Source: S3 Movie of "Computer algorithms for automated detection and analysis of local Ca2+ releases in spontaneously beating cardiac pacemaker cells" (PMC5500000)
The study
The authors isolate single sinoatrial node (heart pacemaker) cells from rabbit and guinea pig, film calcium signals in 2D while the cells beat at about 35°C, and develop software to correct for contraction and to analyse local calcium signals.

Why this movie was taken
It is the same recording as S2 Movie, after processing with SANC Analyser, a plugin that tracks points along the cell's midline and warps each frame, aiming to keep each cell location on the same pixel. One live cell, loaded with the calcium dye fluo-4, is shown in grey (brighter when calcium rises). The species is not stated for this movie. Recorded with a Hamamatsu CCD camera, 63x oil lens, 100 frames per second (10 ms per frame), 600 ms in total. Single panel, no scale bar. The top line is the analysis program's display: frame number, cycle and counters for local calcium releases (LCRs); the counters read 0 in the first and last frames.

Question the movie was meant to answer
After this processing, how much does the cell still move, and where and when does calcium fluorescence change within it?

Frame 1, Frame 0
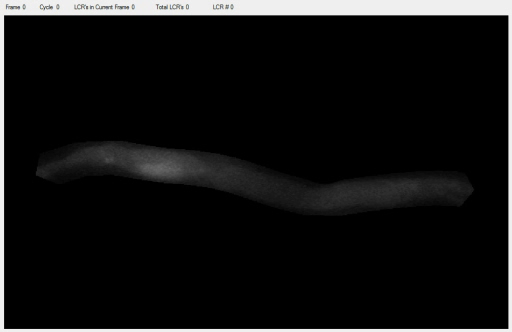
This is a single sinoatrial node cell, a long, thin pacemaker myocyte that beats without nerve input. Work on such cells shows how: after each beat, SERCA refills the sarcoplasmic reticulum while the membrane slowly depolarises. Ryanodine receptors then open in local clusters (LCRs), and the sodium-calcium exchanger expels that calcium, carrying inward current that helps bring the membrane to threshold. L-type calcium current then triggers release throughout the cell, and the myofilaments shorten it. Fluo-4 reports the calcium, but shortening also moves each release site, so the experiment asks whether warping the frames can hold sites still enough to separate true calcium changes from motion.

The cell now appears to be between whole-cell transients, because fluo-4 is dim along most of its length. One elongated patch, about a third of the way along and nearer one edge, is brighter, and a tiny spot lies between it and the nearer end. The patch is probably the nucleus or a thicker region holding more dye, though a local release is possible; persistence over the coming frames would argue against release. The zero counter doesn't settle this, since detection may not be running. The angular ends are probably mask edges rather than true cell tips.

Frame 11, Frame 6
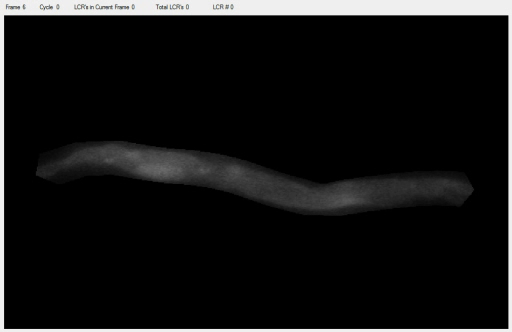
The cell is now firing local calcium releases, most likely ryanodine receptor clusters opening one after another between whole-cell transients. The largest begins within 10 ms as a small spot at one edge of the bend, then spreads along that edge in both directions, each front advancing by about 2.5% of the cell's length per 10 ms. The origin dims slightly between the two fronts, and the one facing the far end stays brightest, so each release site probably triggers its neighbours while earlier sites close and calcium is cleared. From Frame 3, smaller spots appear between the bend and the bright patch, progressively nearer the patch, either as a short wavelet or as separate sites. Brief spots also appear near the far end at Frames 3–4, and at the edge just beyond the patch, toward the nearer end, at Frames 5–6.

By Frame 6 fluo-4 is modestly higher along the middle of the cell, but no synchronous transient has begun. The patch persists, favouring nucleus or thickness over release. The tiny spot toward the nearer end keeps its place, so motion doesn't explain these changes. The counters stay at zero despite visible releases, so detection is probably not running.

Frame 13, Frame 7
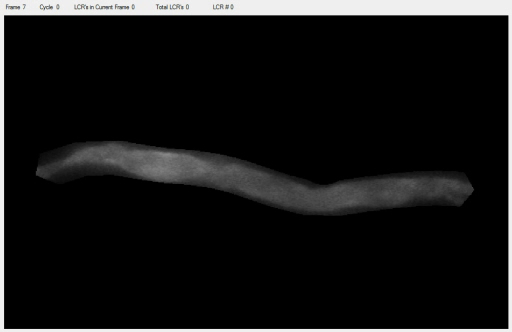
The cell is probably starting its whole-cell calcium transient: within 10 ms fluo-4 rises along nearly its full length, including the far part that was dim a frame ago. A travelling release could not cover that distance so fast, since the fronts at the bend advanced only about 2.5% of the cell's length per 10 ms, so the likely trigger is an action potential opening L-type channels, whose calcium entry recruits ryanodine receptors almost everywhere at once. Voltage was not recorded, and many local releases merging could contribute.

The rise is uneven. A new streak appears along the edge opposite the persistent patch, perhaps a late local release or release beneath the membrane leading the interior. The separate spots between patch and bend, and the bend's bright front, now blend into the raised background, as expected if neighbouring sites are releasing too. The tiny spot toward the nearer end has not moved, so shortening doesn't explain the brightening; in heart cells generally, force lags calcium.

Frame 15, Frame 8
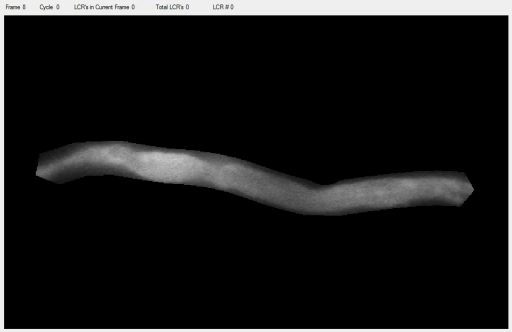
The cell's calcium transient is now clearly under way: fluo-4 rises again from end to end within 10 ms, about twice as steeply as in the previous interval. That strengthens the case for an action potential recruiting ryanodine receptors throughout the cell, rather than a few local releases merging.

The rise is largest just beside the persistent patch, where the edge streak has disappeared into a bright zone spanning most of the cell's width. Release beneath the membrane followed by the interior would fit, though one streak is thin evidence. The patch itself gains less, about 1.5-fold against 1.8-fold beside it. Nuclear calcium lags the cytosol in other heart cells (PMC4405540), so a nucleus fits, but dye-rich cytoplasm remains possible.

The bend also brightens less in this step, about 1.4-fold. It had a head start from its local release, so partly depleted stores or refractory receptors are possible but not required. Shortening is probably beginning: texture around the tiny spot near the nearer end has slid toward mid-cell by about 1% of the cell's length. That is residual motion.

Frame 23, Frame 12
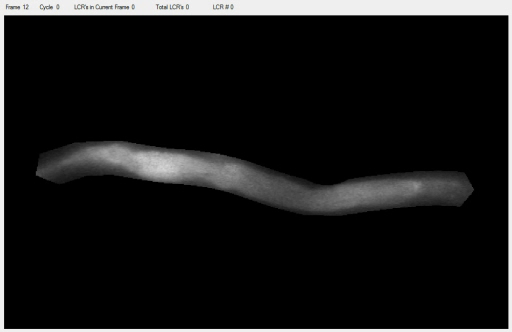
The cell's calcium transient peaks and begins to turn over. Along the bend and the stretch beyond it, fluo-4 rises for another 10–20 ms, then eases by Frame 12. Net removal has probably begun there: ryanodine receptors close while SERCA reloads the store and the sodium-calcium exchanger expels calcium. The thick region around the persistent patch stays bright, so decline is uneven.

Both ends dim early, the far end most. Faster clearance is possible, but the far tip's mottled detail fades between Frames 10 and 12, so contraction is probably carrying that end out of focus. Just inside it, a small spot sharpens and moves little over about 30 ms. It could be sustained release, but also a fixed structure or a fold formed by shortening.

The software's mask sets most of the outline, so internal landmarks show motion better. Near the nearer end, texture sits about 1.5–2% of the cell's length closer to mid-cell at Frames 9–11 than at rest, then starts back. Shortening has therefore left residual sliding, although brightening blurs that landmark.

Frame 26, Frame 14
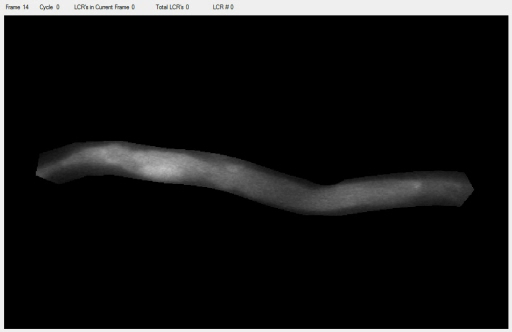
The cell is now in the decay phase of its calcium transient: fluo-4 falls over both 10 ms steps along nearly the whole length, including the thick region that was still bright at Frame 12. Removal must now outpace release, probably because ryanodine receptors have largely closed while SERCA and the sodium-calcium exchanger keep working. The exchanger's share carries inward current, which in pacemaker cells generally opposes repolarisation.

The thick region does not dim evenly. Its side opposite the persistent patch loses signal faster, so the patch stands out again near its original edge. Nuclear calcium generally decays more slowly than cytosolic calcium, so this revives the nucleus as a candidate, although extra thickness or dye could also leave it brighter.

Between patch and bend, a small oval spot stays put as its surroundings fade, and the spot near the far end also persists. Both now look more like fixed structures than releases, and their steadiness suggests little residual motion there over these 20 ms.

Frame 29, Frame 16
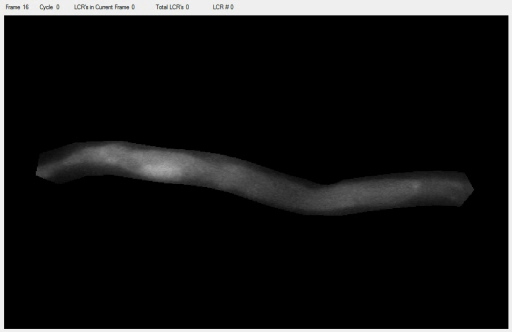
The cell keeps clearing calcium: fluo-4 falls over both 10 ms steps along nearly its whole length, with no new local release or travelling front. SERCA and the sodium-calcium exchanger are probably still outpacing any remaining release. The quiet fits work on heart cells generally, where ryanodine receptors are refractory and the store is still refilling just after a transient, although weak releases could hide in the raised background.

The persistent patch dims too, but stays brightest as the cytoplasm around it darkens. That still fits slower nuclear decay or extra thickness.

The small oval spot between patch and bend softens by Frame 16, but it never brightens, and it stays roughly a fifth brighter than the cytoplasm around it while both decline. A fixed dye-rich or thicker spot explains that better than a late release. The far-end spot likewise dims in step with its surroundings and holds its position over these 20 ms, so a fixed structure is likelier there too.

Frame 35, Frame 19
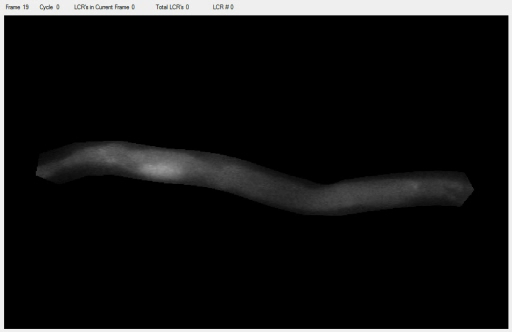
The cell is still in the decay of its transient. Over these 30 ms fluo-4 fades gradually along nearly its whole length, with no travelling front or clear new release. SERCA is probably still refilling the store for the next round of local releases, while the sodium-calcium exchanger expels the remainder.

The persistent patch loses less contrast than the cytoplasm between it and the bend, so it stands out as a compact oval, much as it did before the transient. Its return to that form supports a nucleus or a thicker, dye-rich region, without separating the two.

Fine wispy detail reappears near the far tip, where mottling had faded around the peak. As calcium falls the myofilaments should relax, so this end is probably moving back toward its resting position or focus. Weak local release could look similar, but nothing there spreads. The tiny spot toward the nearer end flickers in sharpness without clearly moving, suggesting a fixed structure and little residual sliding.

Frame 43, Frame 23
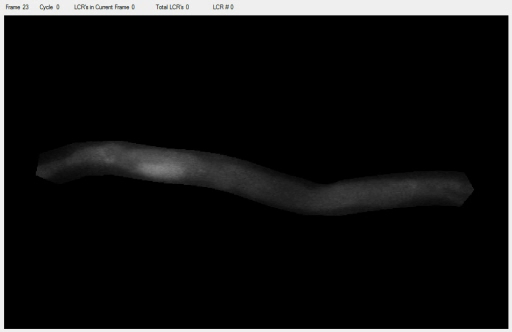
The cell is in the slower tail of its calcium transient: over 40 ms fluo-4 drops in small steps along nearly the whole length, with no travelling front or clear new release. SERCA and the sodium-calcium exchanger clear less per unit time as free calcium falls, so a slowing decline is expected. The store is probably refilling and ryanodine receptors recovering, which must progress before local releases can resume. A faint speck beside the persistent patch, toward the bend, is too weak to count as one.

The patch dims too but keeps its oval shape and place, so its dye still follows calcium whether it is nucleus or thick cytoplasm. The small spot toward the nearer end stands out more as its surroundings darken.

The far-end spot grows fainter only in step with its surroundings, as a fixed structure would. Both spots settle back to their resting positions by about Frame 21, so the cell has probably relaxed about 140 ms after the upstroke, before calcium has fully returned to rest.

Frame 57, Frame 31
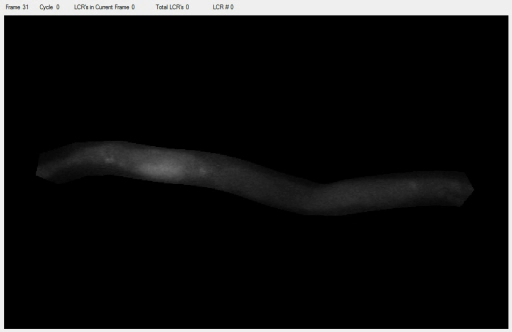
The cell has probably brought cytosolic calcium close to its resting level: over 80 ms fluo-4 falls only a little further along its length, with no front. A faint, diffuse rise around the persistent patch at Frame 30 interrupts the decline. A small spot then appears within 10 ms beside the patch, toward the bend, near the faint speck seen at Frame 23 and where a spot brightened just before the first transient (Frame 6). It may be the first distinct local release since the transient, about 240 ms after the upstroke, which would mean that ryanodine receptors there have recovered and their store is sufficiently refilled. However, the tiny spot toward the nearer end sharpens in the same frame, so a change in focus or alignment could reveal both. Brief fading or spreading would favour release; persistence would favour a structure.

The patch slowly dims and its border softens, as nuclear calcium or dye-rich cytoplasm returning toward rest would predict. The far-end spot keeps its place and its contrast with its surroundings, supporting a fixed structure with little residual sliding there.

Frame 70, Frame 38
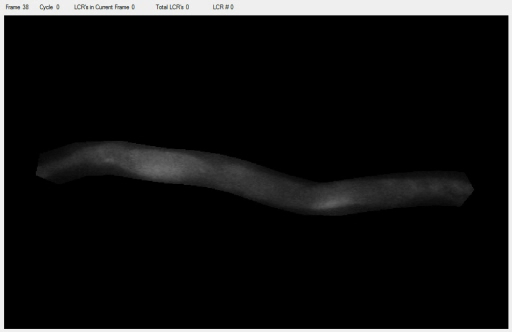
The cell has resumed local calcium release. The spot beside the persistent patch enlarges by Frame 32, then softens and spreads toward the patch while staying raised, which confirms release rather than a structure. A rounder spot appears nearer the bend at Frame 34, where one fired before the first transient, and spreads toward the bend as it fades by Frame 36. From Frame 33 a third site lights the edge opposite the patch, drifts toward the nearer end, and is clearest at Frames 35–36. Gaps separate these sites, so they may be firing independently.

The bend's edge fires again, starting at Frame 35 slightly farther toward the far end than before. Its bright streak travels toward the patch, probably as neighbouring sites recruit one another; the earlier release there spread both ways. The recurrence suggests a release-prone region.

Fluo-4 also rises modestly along mid-cell by Frame 38, without a synchronous upstroke. The store has probably refilled enough for release, and sodium-calcium exchange may be adding inward current as the next beat approaches. Counters still read zero, so they aren't tracking these releases.

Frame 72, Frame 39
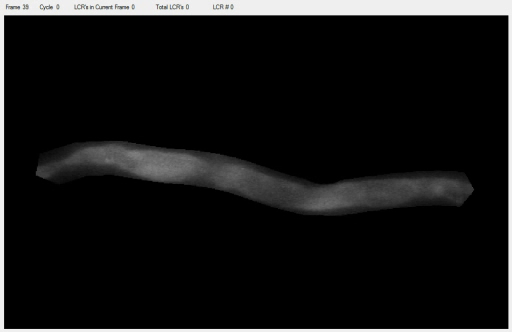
The cell has probably fired its next action potential: within 10 ms fluo-4 rises along nearly its whole length, including the far part well beyond the bend's release. As at Frame 7, the rise outruns any travelling front, so L-type calcium entry recruiting ryanodine receptors is likely. The two upstrokes are about 320 ms apart, or roughly three beats per second. The first distinct renewed release, at Frame 31, came about three-quarters of the way through that interval, so the resumed releases preceded this beat and could have helped trigger it, though timing alone doesn't prove that. In rabbit pacemaker cells, late local releases likewise grow until the next transient engulfs them (PMC3695077).

The rise is again uneven. The stretch between patch and mid-cell lags, and the bend's streak broadens, moves a little nearer the patch and blends into its brightening surroundings. A streak appears on the side opposite the patch, but nearer the nearer end than the Frame 7 streak. The exact early site therefore differs between beats, which argues against one fixed structure simply lit by rising calcium.

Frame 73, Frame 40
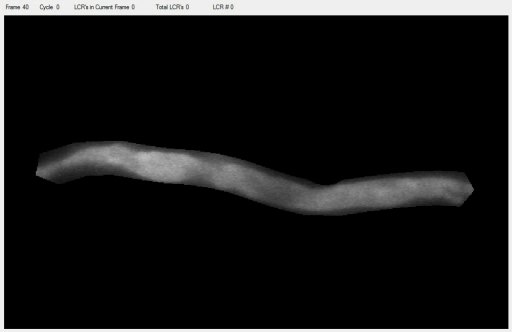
The cell's second calcium transient is now in its steep phase: fluo-4 jumps along nearly the whole length within 10 ms, more than in the step before. The first transient did the same at Frame 8, so an action potential recruiting ryanodine receptors throughout the cell remains the best reading.

The broad regional pattern also repeats. Around the persistent patch, a bright zone again spans most of the cell's width, absorbing the edge streak, as if early release at the edge is joined by the interior. Such repetition favours fixed differences in release sites, thickness or dye over chance.

The bend gains less than neighbouring cytoplasm, about 1.3-fold against nearly 1.9-fold farther along, so its streak blends in. It had just released locally and started higher, so this need not mean depleted stores or refractory receptors, and calcium spreading out of the streak could hide new release. The brightest part of the bend's edge has also moved on toward the patch. The stretch between mid-cell and bend stays dimmer, so less dye or thickness may contribute.

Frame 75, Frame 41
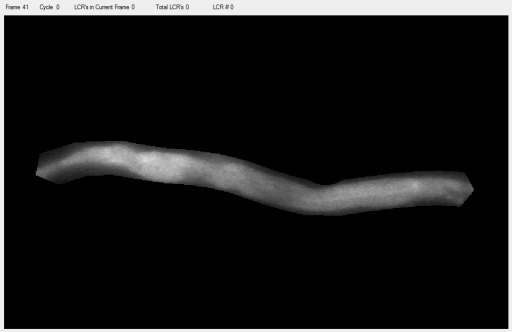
The cell is still filling with calcium about 20 ms after the second upstroke: fluo-4 rises again along nearly its whole length, although the step is about a third of the last. Release therefore still outpaces removal by SERCA and the sodium-calcium exchanger, but the gap is probably narrowing as ryanodine receptors close and stores empty.

The thick region and the stretch toward the nearer end become brightest. The dimmer gap between that region and mid-cell partly fills in, so late release there or calcium diffusing from its neighbours could be evening out the early pattern. The bend gains modestly, which weakens the idea that its receptors were fully refractory.

Near the far end, a compact spot sharpens about where one did early in the first transient, and uneven detail shows at the tip. Recurrence at a similar phase favours a fixed structure, or a fold formed as shortening starts, over a chance release. Near the nearer end, texture around the tiny spot has again slid toward mid-cell, by about 1.5% of the cell's length, so residual motion returns with shortening.

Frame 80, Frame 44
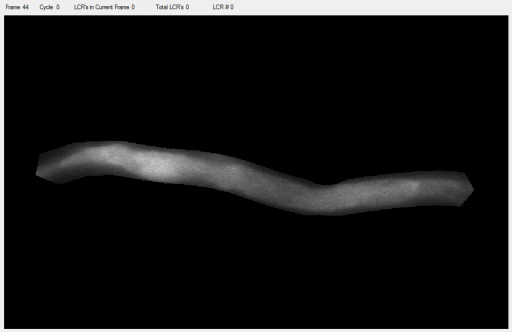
The cell's second calcium transient passes its peak and turns into decay: fluo-4 begins to fall along most of the length at Frame 42, then declines more clearly through Frames 43 and 44. Removal by SERCA and the sodium-calcium exchanger has therefore overtaken release, about 30–40 ms after the upstroke, much as in the first beat. The persistent patch is the exception, brightening until about Frame 43. A lagging nucleus would fit, but shortening could also thicken or shift that region. The bright zone around it narrows toward the patch.

The far end again dims most, and the streaks near its tip change shape and fade within 30 ms. Just inside it, the compact spot broadens into a wedge, ending abruptly where the dimmer tip begins. Its return at the same phase of both beats, without spreading, favours a structure or fold revealed by contraction over local release. The tip is probably being pulled out of focus, residual motion that midline warping cannot correct. The nearer end also remains displaced toward mid-cell, by about 1.5% of the cell's length at Frame 42 and less by Frame 44.

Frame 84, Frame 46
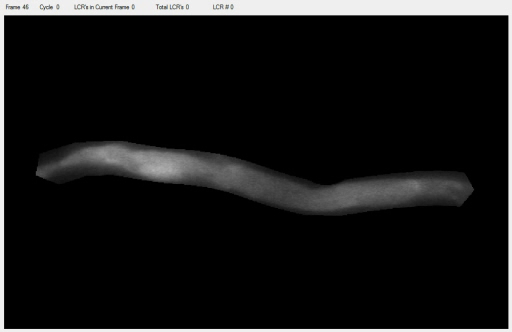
The cell is clearing calcium from its second transient: fluo-4 falls over both 10 ms steps along nearly its whole length, with no front or clear new local release. SERCA and the sodium-calcium exchanger are probably outpacing any remaining release about 70 ms after the upstroke, as at the same phase of the first beat. The thick region dims faster on the side opposite the persistent patch, so the patch stands out again near its own edge. That repeats Frame 14 and supports a lasting regional difference, either slower nuclear decay or greater thickness. A broad, slightly brighter area at mid-cell fades in place, as shared clearance predicts.

Near the far end, the wedge shrinks back toward a compact spot, its abrupt border softens, and a curved streak reappears at the tip by Frame 46. The tip is probably shifting through focus or beginning to relax, although calcium is still raised. This local change is residual motion, while the patch and mid-cell show little sliding.

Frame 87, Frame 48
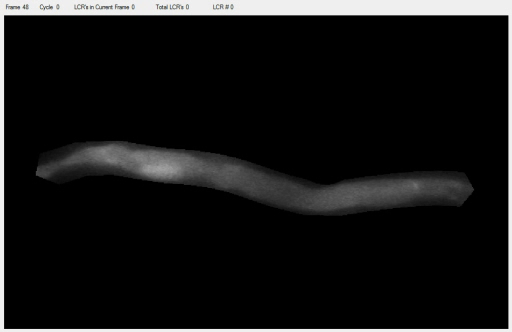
The cell keeps removing calcium about 90 ms after the second upstroke: fluo-4 falls over both 10 ms steps along nearly its whole length, with no travelling front or clear new release. As at this phase of the first beat, SERCA and the sodium-calcium exchanger are probably outpacing any remaining release while ryanodine receptors stay refractory.

The cytoplasm around the persistent patch darkens, leaving a more compact oval in the same place. The broad brighter area at mid-cell also fades in place. The spot that stood out as a small oval in the first beat remains about a fifth to a quarter brighter than its surroundings, much as it was then. That repetition favours a lasting thicker or dye-rich spot over a one-off late release.

Near the far end, the wedge finishes narrowing to a thin, compact spot, so that region is probably relaxing back toward its resting shape or focus. The patch again shows little sliding, so the residual motion of peak contraction has mostly subsided.

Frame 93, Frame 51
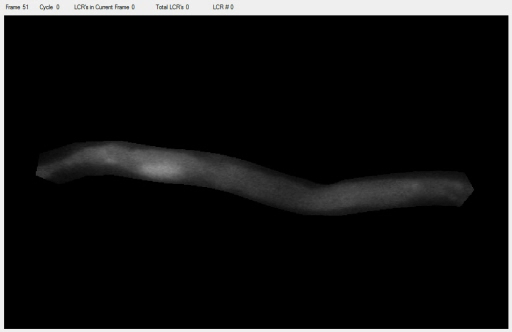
The cell is still clearing calcium about 120 ms after the second upstroke: fluo-4 falls in small steps along nearly its whole length over these 30 ms, with no front or clear new release. SERCA is probably refilling the store while the sodium-calcium exchanger expels calcium, as at the matching phase of the first beat (Frame 19). The broad area at mid-cell has almost merged with its surroundings, whereas the persistent patch remains a distinct oval in place.

The tiny spot toward the nearer end emerges again as the cytoplasm around it dims. Its return at the same place and similar phase supports a fixed structure, perhaps a dye-rich compartment, and suggests that the warping registers this region well once contraction has mostly passed.

The far-end spot dims without spreading, keeping nearly the same contrast with its surroundings, while fine detail persists at the tip. Falling calcium signal around a fixed structure explains that more simply than loss of focus.

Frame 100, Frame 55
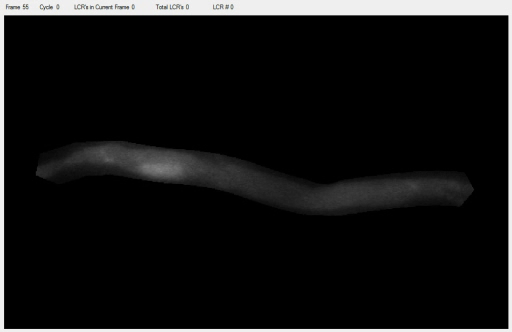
The cell is in the slow tail of its second calcium transient, about 160 ms after the upstroke: fluo-4 falls by small steps along nearly its whole length over these 40 ms, with no front or clear new release. As at the matching phase of the first beat (Frame 23), SERCA and the sodium-calcium exchanger probably remove less per step as free calcium falls, while the store refills and ryanodine receptors recover. Distinct local release resumed about 240 ms after the first upstroke, so quiet here is expected if this cycle keeps the same timing.

The persistent patch dims slowly but holds its shape and place, while the broad area at mid-cell is now nearly lost in its surroundings. The far-end spot keeps roughly the same contrast with its surroundings, without spreading, as a fixed structure would. It and the tiny spot toward the nearer end settle back to their resting places by about Frame 54. The cell has therefore probably relaxed about 150 ms after this upstroke, much as in the first beat, and little residual sliding remains.

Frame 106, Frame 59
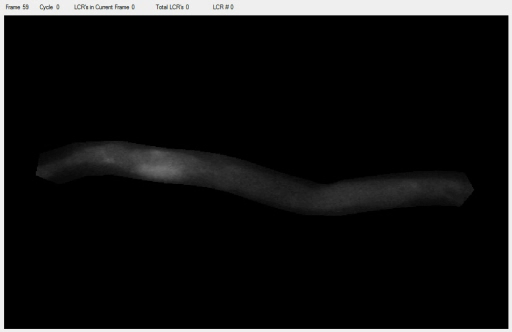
The cell's global calcium is still declining towards rest, but local release may already be resuming. About 200 ms after the second upstroke, fluo-4 brightens by nearly 30% within 10 ms at one spot on the edge opposite the persistent patch, while most of the cell dims. Recovered ryanodine receptors there probably open from a refilled store. The same spot streaked at the first upstroke (Frame 7) and brightened before the second (Frames 35–36), and brightening without a whole-cell rise favours a release-prone site over a structure lit by global calcium. The first distinct release came at about 240 ms last cycle, so this is slightly earlier. The recording ends here, so its fading or spread, and any third beat, go unseen.

A faint speck beside the patch, toward the bend, lies near last cycle's first release, but is too weak to call.

The patch and the tiny spot toward the nearer end are at their resting places. Over both beats, residual motion was clearest at the two ends around peak contraction: sliding near the nearer end, and lost detail at the far tip. The masked outline cannot measure it.

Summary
A pacemaker cell generally beats through two coupled clocks. Membrane currents and local sarcoplasmic-reticulum releases, acting through sodium-calcium exchange, bring it to threshold. L-type calcium entry then triggers release cell-wide, and SERCA and the exchanger clear the calcium. Only calcium was recorded here, so the voltage steps are inferred.

The cell completed one full cycle and most of a second. Local releases appeared at about 10–60 ms, the largest spreading both ways along one edge of the bend. Fluo-4 then rose along nearly the whole cell at 70 ms, peaked near 90–100 ms, lost half its rise by about 150 ms and neared rest by about 300 ms. Distinct local release resumed at 310 ms beside the bright patch, then nearer the bend, at the edge opposite the patch, and from 350 ms at the bend's edge. The second upstroke came at 390 ms, 320 ms after the first (roughly three beats per second), and peaked near 410 ms. First release at 240 of 320 ms is broadly in line with isolated rabbit and guinea-pig cells, where release periods average about four-fifths of the cycle (PMC5612473). At 590 ms, one edge spot opposite the patch brightened, possibly the next local release.

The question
Mostly answered. Between beats, the tiny spot near the nearer end and the far-end spot sit at the same places. Around peak contraction (Frames 8–13 and 40–44), texture near the nearer end still slides toward mid-cell by about 1.5–2% of the cell's length, and the far-end spot shifts by under 1%. In the uncorrected movie the far spot moves nearly 2% inward, and the nearer end also swings sideways by about 1%. Warping therefore removes most sideways motion and much of the far-end travel, but little of the lengthwise sliding near the nearer end. The far tip also loses detail around peak contraction in both versions, a focus change that warping cannot fix. The nearer landmark blurs at peak, so these figures are approximate, and without a scale bar they stay relative.

Calcium timing is clear: local releases at Frames 1–6 and 30–38, and near-whole-cell rises at Frames 7–10 and 39–41, each followed by decay. End brightness around peak mixes calcium with motion. The counters stay at zero throughout because detection is not shown here; the detection movie of this recording reports 64 events, outlined between the two transients, though many are tiny.

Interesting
1. Several release sites fired before both beats: the bend's edge, mid-cell, beside the patch and near the far end. Most recur within about 1% of the cell's length, but the bend's release first spread both ways, then started about 7% nearer the far end and ran toward the patch. Fixed ryanodine receptor clusters with variable recruitment would fit; cluster size and position shape propagation (PMC11592670). I'm confident of the recurrence, less of its cause. Record many beats, then stain ryanodine receptors in the same cell.

2. One spot on the edge opposite the patch streaked at the first upstroke, released before the second and brightened again at Frame 59. It could be an early-coupling site beneath the membrane that also releases spontaneously. The second upstroke's edge streak lay nearer the nearer end, so it did not lead both. Faster confocal imaging with voltage recording, with and without L-type block, would test this.

3. The patch is brightest at rest, rises only about two-fold against roughly three-fold elsewhere, and in the second beat peaks about 20 ms after most of the cell. A nucleus would fit, since nuclear transients are slower than cytosolic ones in mouse heart cells (PMC4405540), but thick, dye-rich cytoplasm moved by contraction is not excluded. A nuclear stain, a calcium-insensitive reference dye and blocked contraction would distinguish these.

